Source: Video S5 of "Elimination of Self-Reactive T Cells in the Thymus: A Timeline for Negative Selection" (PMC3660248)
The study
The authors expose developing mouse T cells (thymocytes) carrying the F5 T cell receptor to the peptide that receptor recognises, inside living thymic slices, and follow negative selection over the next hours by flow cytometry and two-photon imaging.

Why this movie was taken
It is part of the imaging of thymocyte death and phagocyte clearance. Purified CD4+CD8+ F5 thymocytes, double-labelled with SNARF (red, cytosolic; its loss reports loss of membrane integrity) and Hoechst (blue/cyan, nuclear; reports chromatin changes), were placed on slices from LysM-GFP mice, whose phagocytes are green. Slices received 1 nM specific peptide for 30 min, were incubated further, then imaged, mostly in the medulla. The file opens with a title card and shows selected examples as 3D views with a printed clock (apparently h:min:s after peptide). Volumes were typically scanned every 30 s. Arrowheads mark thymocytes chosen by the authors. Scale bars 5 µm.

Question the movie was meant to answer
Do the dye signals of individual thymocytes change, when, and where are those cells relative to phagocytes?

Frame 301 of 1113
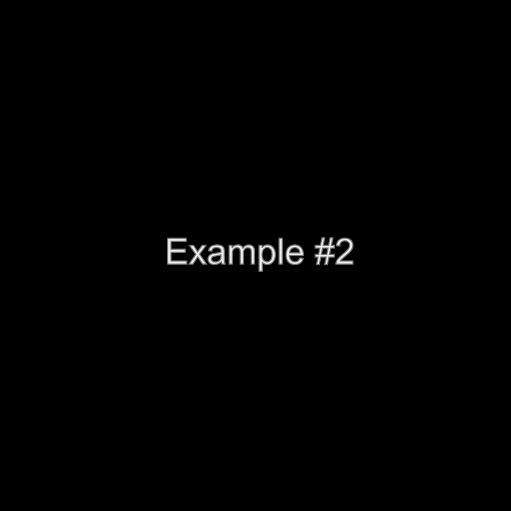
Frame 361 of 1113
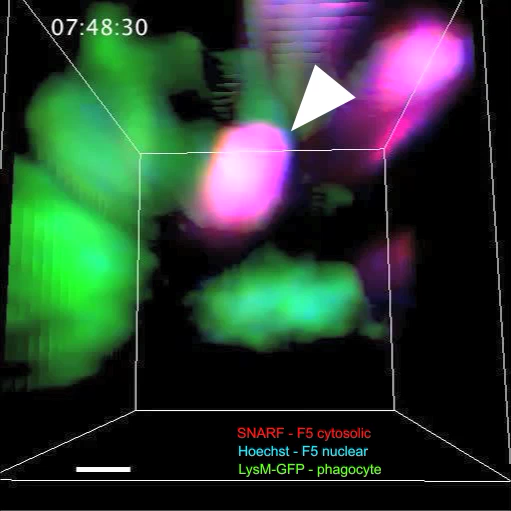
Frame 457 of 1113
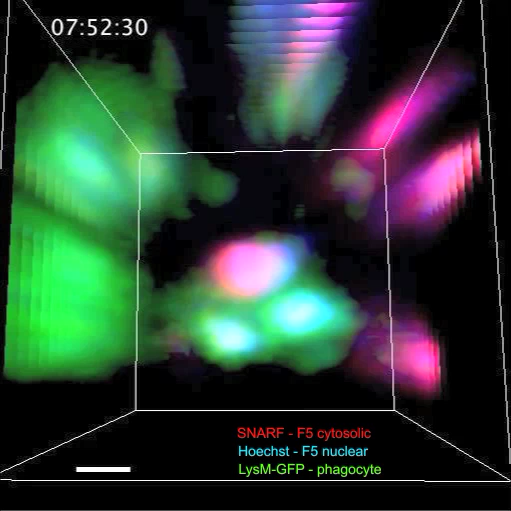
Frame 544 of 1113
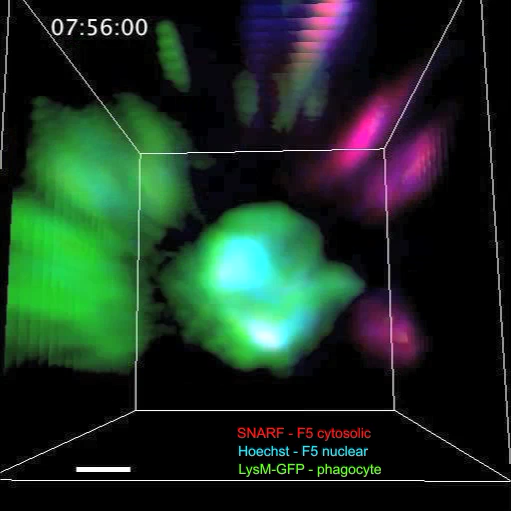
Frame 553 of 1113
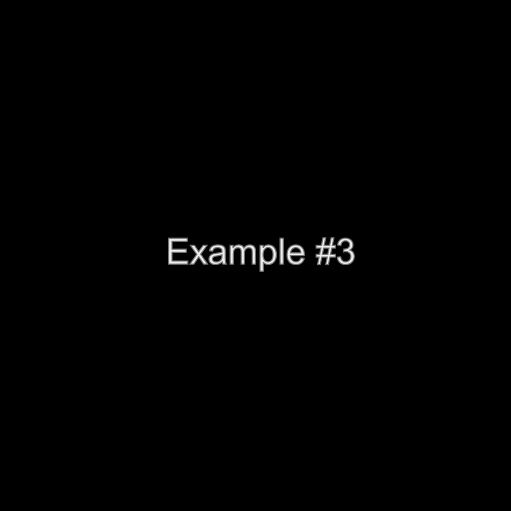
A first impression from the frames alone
A pale mixed-dye spot appears in the phagocyte that did not take the cell: possible nibbling before capture by another phagocyte. Seen: a faint pale spot lies in the flank of the neighbouring phagocyte at 7:50:30, when the marked thymocyte is close to that flank. It is clearer at 7:52:30, brightest and yellowish-white at 7:53:00, and gone at 7:54:30. Its tint suggests SNARF mixed with GFP and Hoechst, unlike the SNARF-poor bodies nearby. During the same interval the thymocyte becomes smaller and moves to the other phagocyte. Inference: the first phagocyte may have torn off and briefly held a piece of thymocyte cytosol (trogocytosis), or two phagocytes may have competed for one target. A thymocyte passing behind, or bright autofluorescence, could look the same.

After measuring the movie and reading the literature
Flickering yellow spot in bystander phagocyte: nibbling not shown
In one filmed example a small yellow spot really does light up in a phagocyte next to a dying T cell, but it flickers and is still bright after a neighbour has eaten the cell, so a freshly bitten piece is not shown and older debris, a glowing granule or overlap in depth are likelier.

The test that matters, following the spot in raw z-planes and separate channels, cannot be run on this rendered movie. What follows concerns one spot in one phagocyte.

In Example 2 a thymocyte lies between two green phagocytes and is finally eaten by the lower one. The first reader saw a pale spot arise in the upper-left phagocyte and wondered whether that cell had bitten off a piece.

The spot is there. At 6 of 16 timepoints it carries clearly more red than expected from the green and blue of the same phagocyte, with box lines masked; a local measure adds two weaker ones. It is yellow, raised in all three channels, and in 5 of 6 timepoints streaked near the viewing depth, as a small z-blurred body would be.

The time course does not fit a piece briefly held. The spot is strong at 7:50:00, almost gone at 7:51:00, back from 7:52:00 to 7:54:00, weak at 7:54:30 and at its highest (108) at 7:55:00, when the thymocyte is inside the other phagocyte and SNARF-poor. From 7:51:00 the thymocyte is over 100 px away.

Some facts favour nibbling. At 7:49:30 and 7:50:00 a second red lobe sits on the thymocyte, facing the bystander, with weak mixed signal across the gap. The spot is absent in all three earlier timepoints. But lobe and spot coexist 48 px (roughly 4 um) apart, and no piece is seen crossing, though 30 s sampling could miss it. The lobe also inflates the thymocyte's outline, so later 'shrinkage' does not measure lost cytosol.

The likeliest source, by inference, is a body already in or near the bystander: a partly degraded corpse or an autofluorescent granule. The tint resembles a dye-losing engulfed thymocyte in the same scene, and 900 nm excitation leaves autofluorescence open. Overlap in depth is also possible. Evidence against my own reading: prior presence is not shown, and the flicker does not follow the Hoechst body in the same cell (r=0.07) or phagocyte green (r=-0.12), so a common focus shift is not the cause. What makes it flicker is unknown.

Figure 6C prints this example with the patch visible but unmarked; retrieved passages do not discuss it. Thymocyte protein transfer to thymic epithelium is the nearest known result. 'Artefact' here is a verdict on the claimed transfer: autofluorescence, overlap and display effects together (about 55%) outweigh a real old remnant (about 30%) or a fresh bite (about 10-15%).

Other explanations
(1) Piece of the marked thymocyte or its lobe (trogocytosis or bleb uptake), about 15%. For: spot first stands out at 7:50:00, when the lobe faces the bystander; weak mixed-colour signal spans the gap at 7:49:30 (R 85-125, G 94-204 along the line) and at 7:50:00 (R 91-185); no spot in the 3 earlier timepoints; thymocyte-like colour. Against: lobe and spot are both present at 7:50:00, 48 px apart; a crossing piece was seen in 0 of 1 event; the spot almost vanishes for a minute and is as bright 5 min later. A crossing shorter than the 30 s scan interval could be missed. (2) Overlap in depth with another thymocyte or fragment, about 20%. For: one view only, strong z-blur, yellow overlap rim in S6. Against: spot stays within about 31 px in x over 5 min in the same flank, and green rises too; but the rendering mode is unknown, so green rise is not decisive. (3) Noise, compression or box line, about 5%: box corner crosses the spot, but signal survives masking at 6 timepoints. (4) Two phagocytes competing for one cell: projected nearness only; not tested, no pulling or exchange seen.

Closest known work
Nearest: PMC4811443 (opened, passages): thymocyte surface and intracellular proteins reach thymic epithelial cells; it names trogocytosis and uptake by DCs and macrophages as possible routes; recipient differs. PMC4786427 (opened, passages): macrophages take cytosol and membrane from living neighbours on contact; other setting. PMC3660248 (opened, passages): source, same example, spot not discussed in passages read. PMC6957271 (opened, passages): follow-up with the same slice imaging; no match for trogocytosis, fragment or autofluorescence. PMC7612538 (opened, passages): several fly macrophages often needed for one fragmenting corpse. PMC7262594 (opened, passages): mutant fly macrophages nibble corpses. PMC9754631 and PMC8093439 (opened): nothing relevant returned. Left as new: nothing established; only an unproved possibility of a live thymic case, in one event.

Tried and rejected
Box line as source: masked, signal persists. Shared brightness or z jitter as cause of the flicker: not supported (r=-0.12 and 0.07). S6 Example 1 as a wider view of the same event: clock ranges overlap in Figure 6E but the layout differs, not used. First census dominated by Hoechst-bright bodies and contact zones, replaced by a stricter one whose S6 half is polluted. Automatic scale-bar reading failed; micrometres are by eye. Centroid fits at weak timepoints are unreliable (values of 0 or 109.8 at 7:49:00-7:49:30) and were not used.

